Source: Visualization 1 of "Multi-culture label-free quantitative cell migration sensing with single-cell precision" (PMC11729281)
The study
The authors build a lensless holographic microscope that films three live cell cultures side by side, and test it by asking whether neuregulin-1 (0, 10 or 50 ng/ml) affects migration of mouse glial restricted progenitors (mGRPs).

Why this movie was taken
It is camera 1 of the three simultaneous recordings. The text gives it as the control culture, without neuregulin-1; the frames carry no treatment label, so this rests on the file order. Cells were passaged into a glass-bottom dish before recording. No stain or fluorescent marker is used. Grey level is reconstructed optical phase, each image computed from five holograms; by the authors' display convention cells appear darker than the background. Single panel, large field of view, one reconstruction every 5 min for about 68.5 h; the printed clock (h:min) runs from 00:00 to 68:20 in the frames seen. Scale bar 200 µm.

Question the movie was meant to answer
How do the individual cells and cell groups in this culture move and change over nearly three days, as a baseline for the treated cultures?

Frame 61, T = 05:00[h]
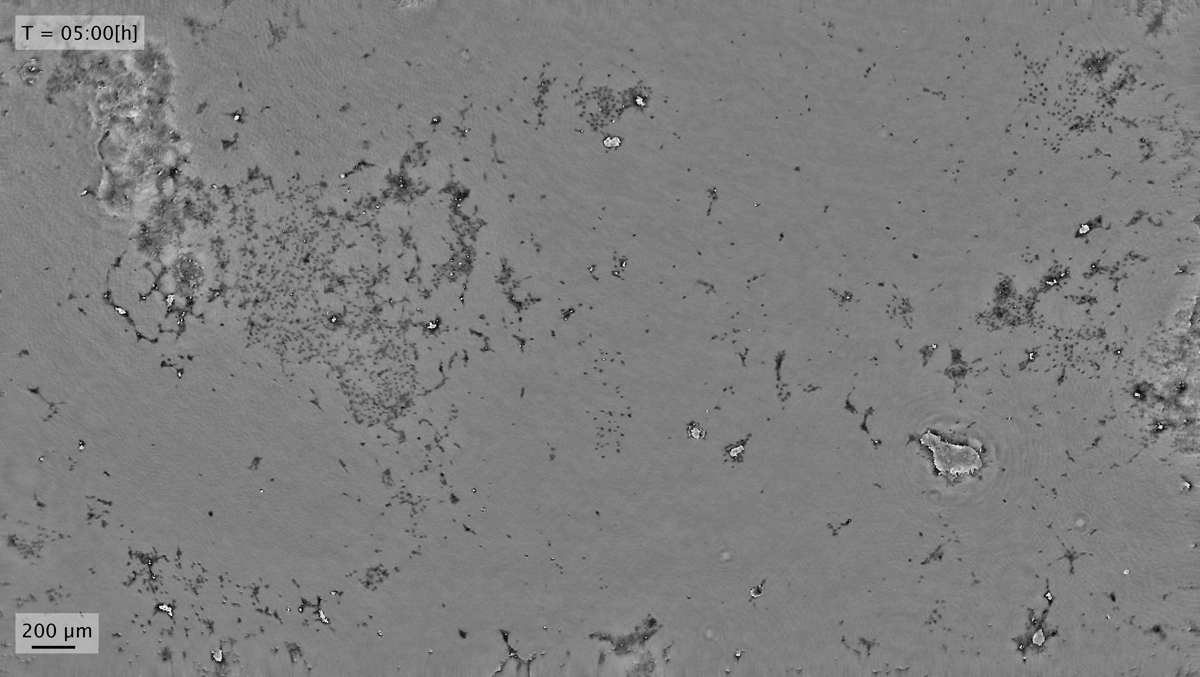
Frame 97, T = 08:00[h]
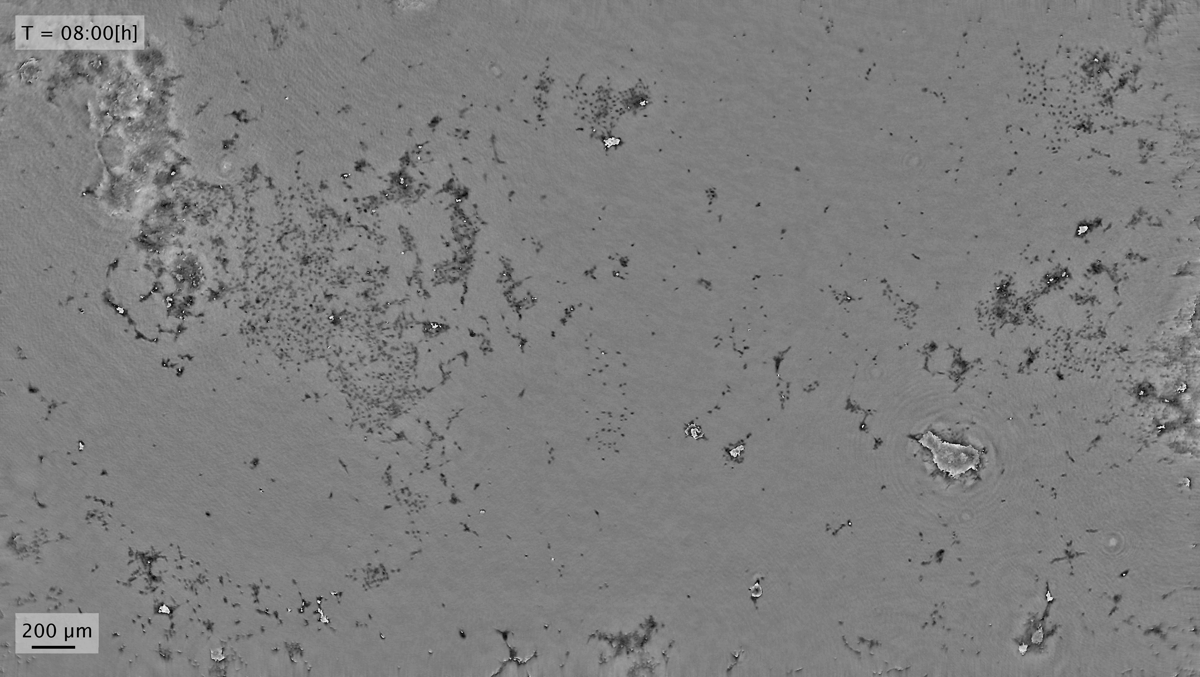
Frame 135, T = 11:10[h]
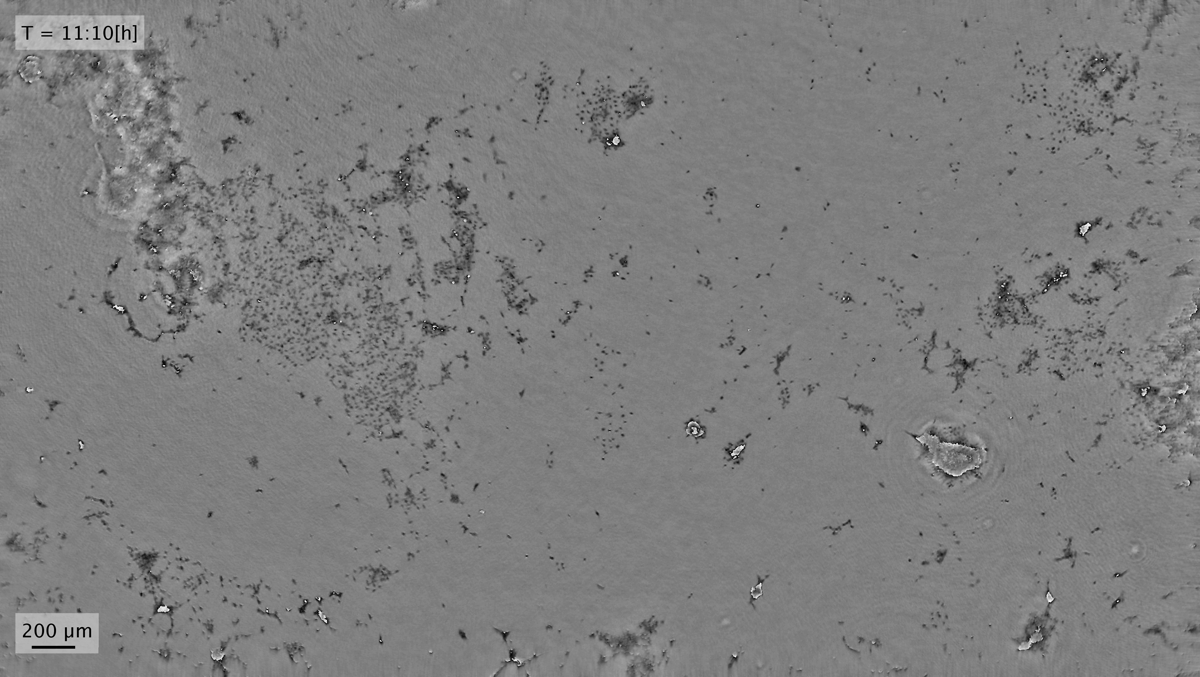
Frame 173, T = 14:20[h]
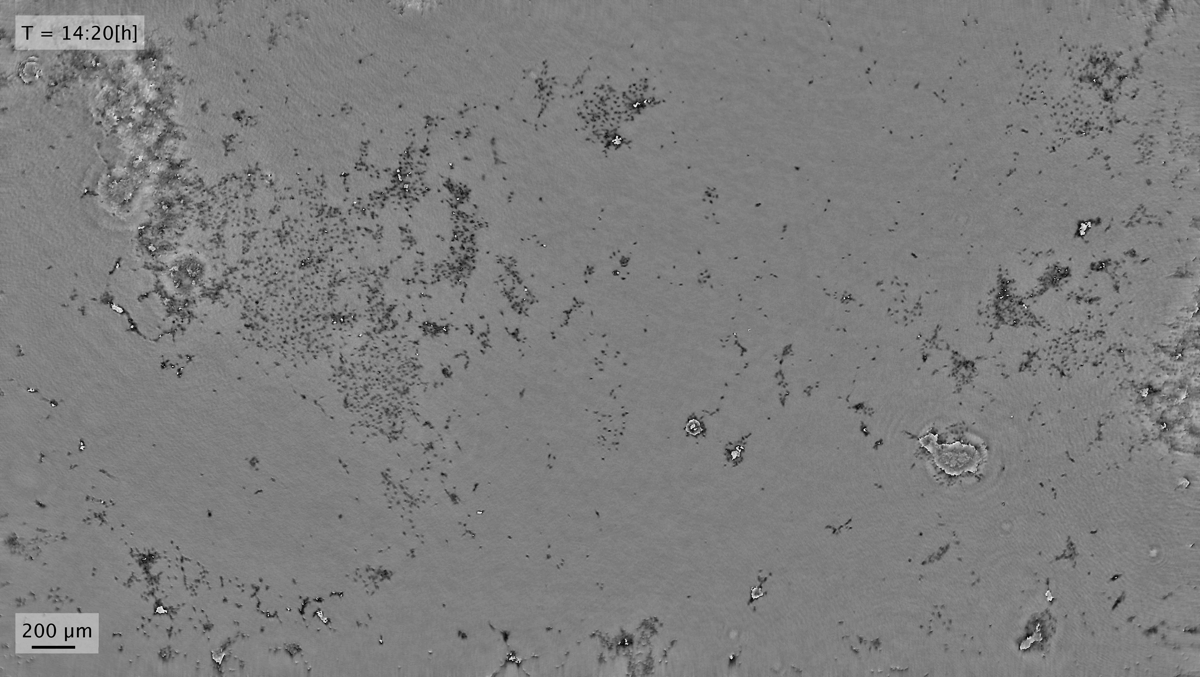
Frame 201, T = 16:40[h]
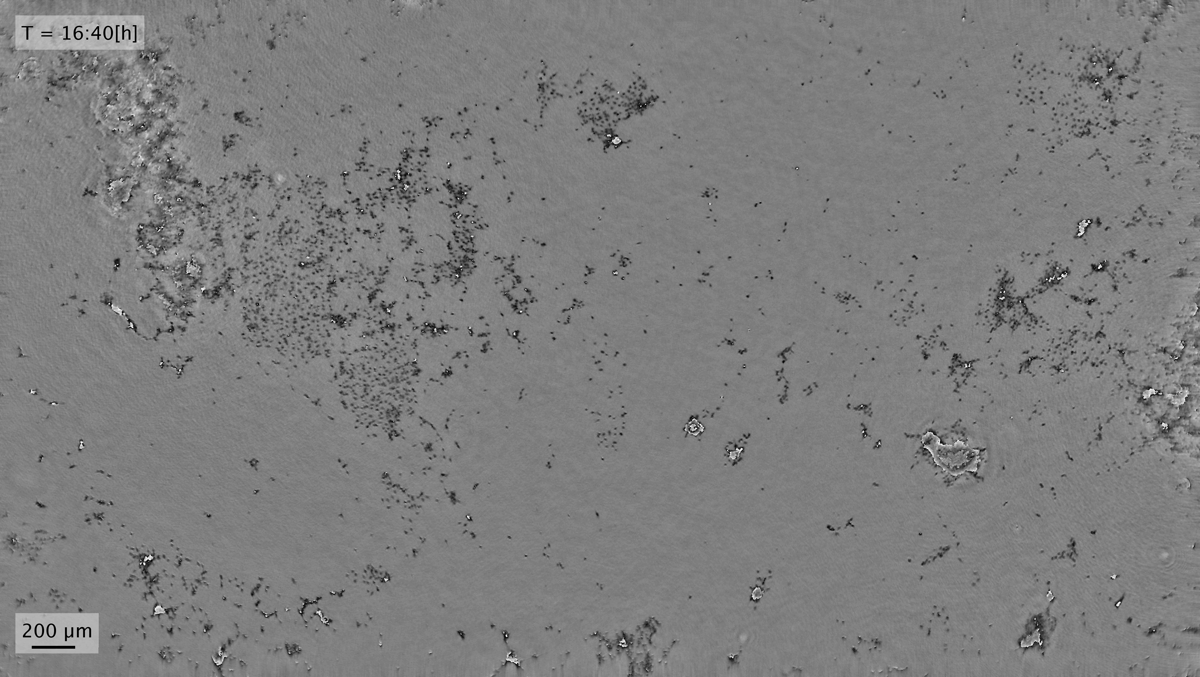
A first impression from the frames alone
The evenly spaced domains may be thin continuous sheets whose dark dots are nuclei or thick cell centres. Seen: the evenly spaced areas repeatedly have smooth, sharp, convex borders. The lower lobe is a clean oval around 41-48 h, and the left-central patch is a rounded block around 58-66 h. Dots inside stay small and regularly spaced, and cells sometimes line the rim. The notes explain the spacing by contact repulsion between separate cells. Inference: repulsion into open space should give a fuzzy, expanding edge, whereas a flat, adherent sheet under tension would give smooth borders, regular spacing of thick centres, little net displacement of bodies and no dispersal. The earlier count of 'separate bodies' would then partly count cell centres in contact with one another. This would change the meaning of single-cell migration measurements in these areas.

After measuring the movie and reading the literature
Patches of glial progenitors moving almost independently
In one mouse glial progenitor culture, the dark dots in two crowded patches moved almost independently of their neighbours in all 8 patch-and-time windows measured, so a tense cell sheet is not supported there, although a very thin layer joining the cells cannot be excluded.

Contact between these cells cannot be tested here: no membrane or nuclear label exists. What can be tested is whether the dots in the two patches behave as a cohesive sheet.

They mostly do not. Over 2 h, neighbouring dots' displacements correlated at 0.06-0.10 in 7 of 8 patch-and-time windows and 0.17 in the eighth, with about zero three spacings away. When a smooth field making about half of the motion shared was added to real frames, the same tracker returned 0.43-0.45. In camera 3, 10 of 10 windows gave 0.00-0.13.

Several measurements lean the other way. Correlation was positive in all 8 windows, and in the lobe it rose at longer lags, to 0.23 over 8 h early and 0.25 over 4 h at the end; the final 8 h value of 0.69 rests on 68 displacements. Neighbours were kept slightly more often than in shuffled data. Between dots, the median grey is within 1.6 levels of bare dish in 10 of 10 windows, but the mean is 0.6-2.9 levels darker than dot tails predict in 9 of 10. A thin, mechanically weak layer is therefore not excluded, especially as this method recovers low-frequency phase poorly. One camera 3 patch does show an obvious early haze, about 9 levels dark in 2 of 5 windows, yet its dots move just as independently. The motion test thus speaks against cohesion, not against contact.

The sharp edge is partly real and was measured in one lobe only. Its width was 10-21 px in 5 of 5 windows before frame 421 and 2-9 px in 4 of 4 after frame 493; only 1 of 9 matched an unsmeared disc, and the estimate is noisy. The lobe radius fluctuated without steady shrinkage. Neither patch was measurably rounder when the first reader said so. Spacing is what random, non-overlapping bodies give.

Free wandering at the measured rate would be expected to blur, not sharpen, an edge (inference). The reader's doubt about repulsion as the whole explanation is therefore reasonable, but what holds the edge is untested: substrate, thin contacts and attraction to clusters are candidates. A sharp boundary need not mean cohesion; in Xenopus, repulsion between two tissues makes one.

The source paper shows this lobe in Fig. 2 and counts many dots as individual cells without examining edges or contacts. Fig. 4, on hologram rescaling, was read only as text. Nothing found here shows that counting dots as cells is wrong, but proof would need a membrane stain.

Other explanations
1. Tense continuous sheet, dots as nuclei or thick centres (about 6%). For: sharp lobe edge in 1 of 9 windows and sharper late than early; weak positive neighbour correlation. Against: correlation 0.06-0.17 in 8 of 8 patch-windows where half-shared motion gives about 0.44.
2. Thin, loose contact layer, mechanically weak (about 22%). For: means 0.6-2.9 levels darker than predicted in 9 of 10 windows; gaps 0.8-3.5 levels (median) below the strip just outside in 10 of 10; camera 3's hazy patch moves just as independently; low-frequency phase is poorly recovered. Against: no haze like camera 3's (about 9 levels); the bright strip outside may be reconstruction halo. Not excluded.
3. Repulsion between separate cells, alone, setting spacing and edge (about 4%). For: dots do not overlap. Against: spacing needs only exclusion by size, and the edge did not blur or advance. A weak role is untested.
4. Display or counting artefact (about 3%). For: bright halo outside may crispen the rim; dots beside bright clusters are masked, so the apparent lobe count drop (141 to 41-92) partly reflects lost detections. Against: width comes from dot positions. The motion result does not depend on it.

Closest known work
PMC11729281 (opened; nearest): same cells and the same lobe in Fig. 2; dots counted as cells. What is left as new is only the test itself: weak neighbour coordination and one lobe edge that became sharper.
PMC4789737 (opened, passages): glial restricted progenitors migrate out of attached aggregates, depending on substrate; same cell type, no edge or neighbour-motion measurement.
PMC5537356 (opened, passages): sharp tissue boundaries can come from ephrin-Eph repulsion at heterotypic contacts, not adhesion differences; differs as a two-tissue Xenopus interface, not a free edge.
PMC5903643 (abstract only): modelled self-repulsion of oligodendrocyte precursors gives uniform density.
PMC11464779 (abstract only): phase accuracy in lensless holography.

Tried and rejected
A check (first gap-grey assay): halo prediction came out NaN; raw mean differences were mixed (lobe +1.4 to -2.7, left +0.9 to +2.4; medians positive), so it does not support a dark layer in the left patch; redone with a different outside zone in a check. A check gave no output; replaced by a check. A check stopped with an error after the main-movie patches; isolated cells and camera 3 followed in checks. Isolated dots are a poor control (21-86 displacements per row; many nearly static, probably debris). Neighbour retention is weakly informative because dots move less than one spacing. Lobe radius does not shrink steadily: 36.7, 39.7, 38.0, 32.3, 31.3, 35.7, 36.3, 32.3, 32.3 px, so I no longer claim contraction. Six literature searches found no report of this.

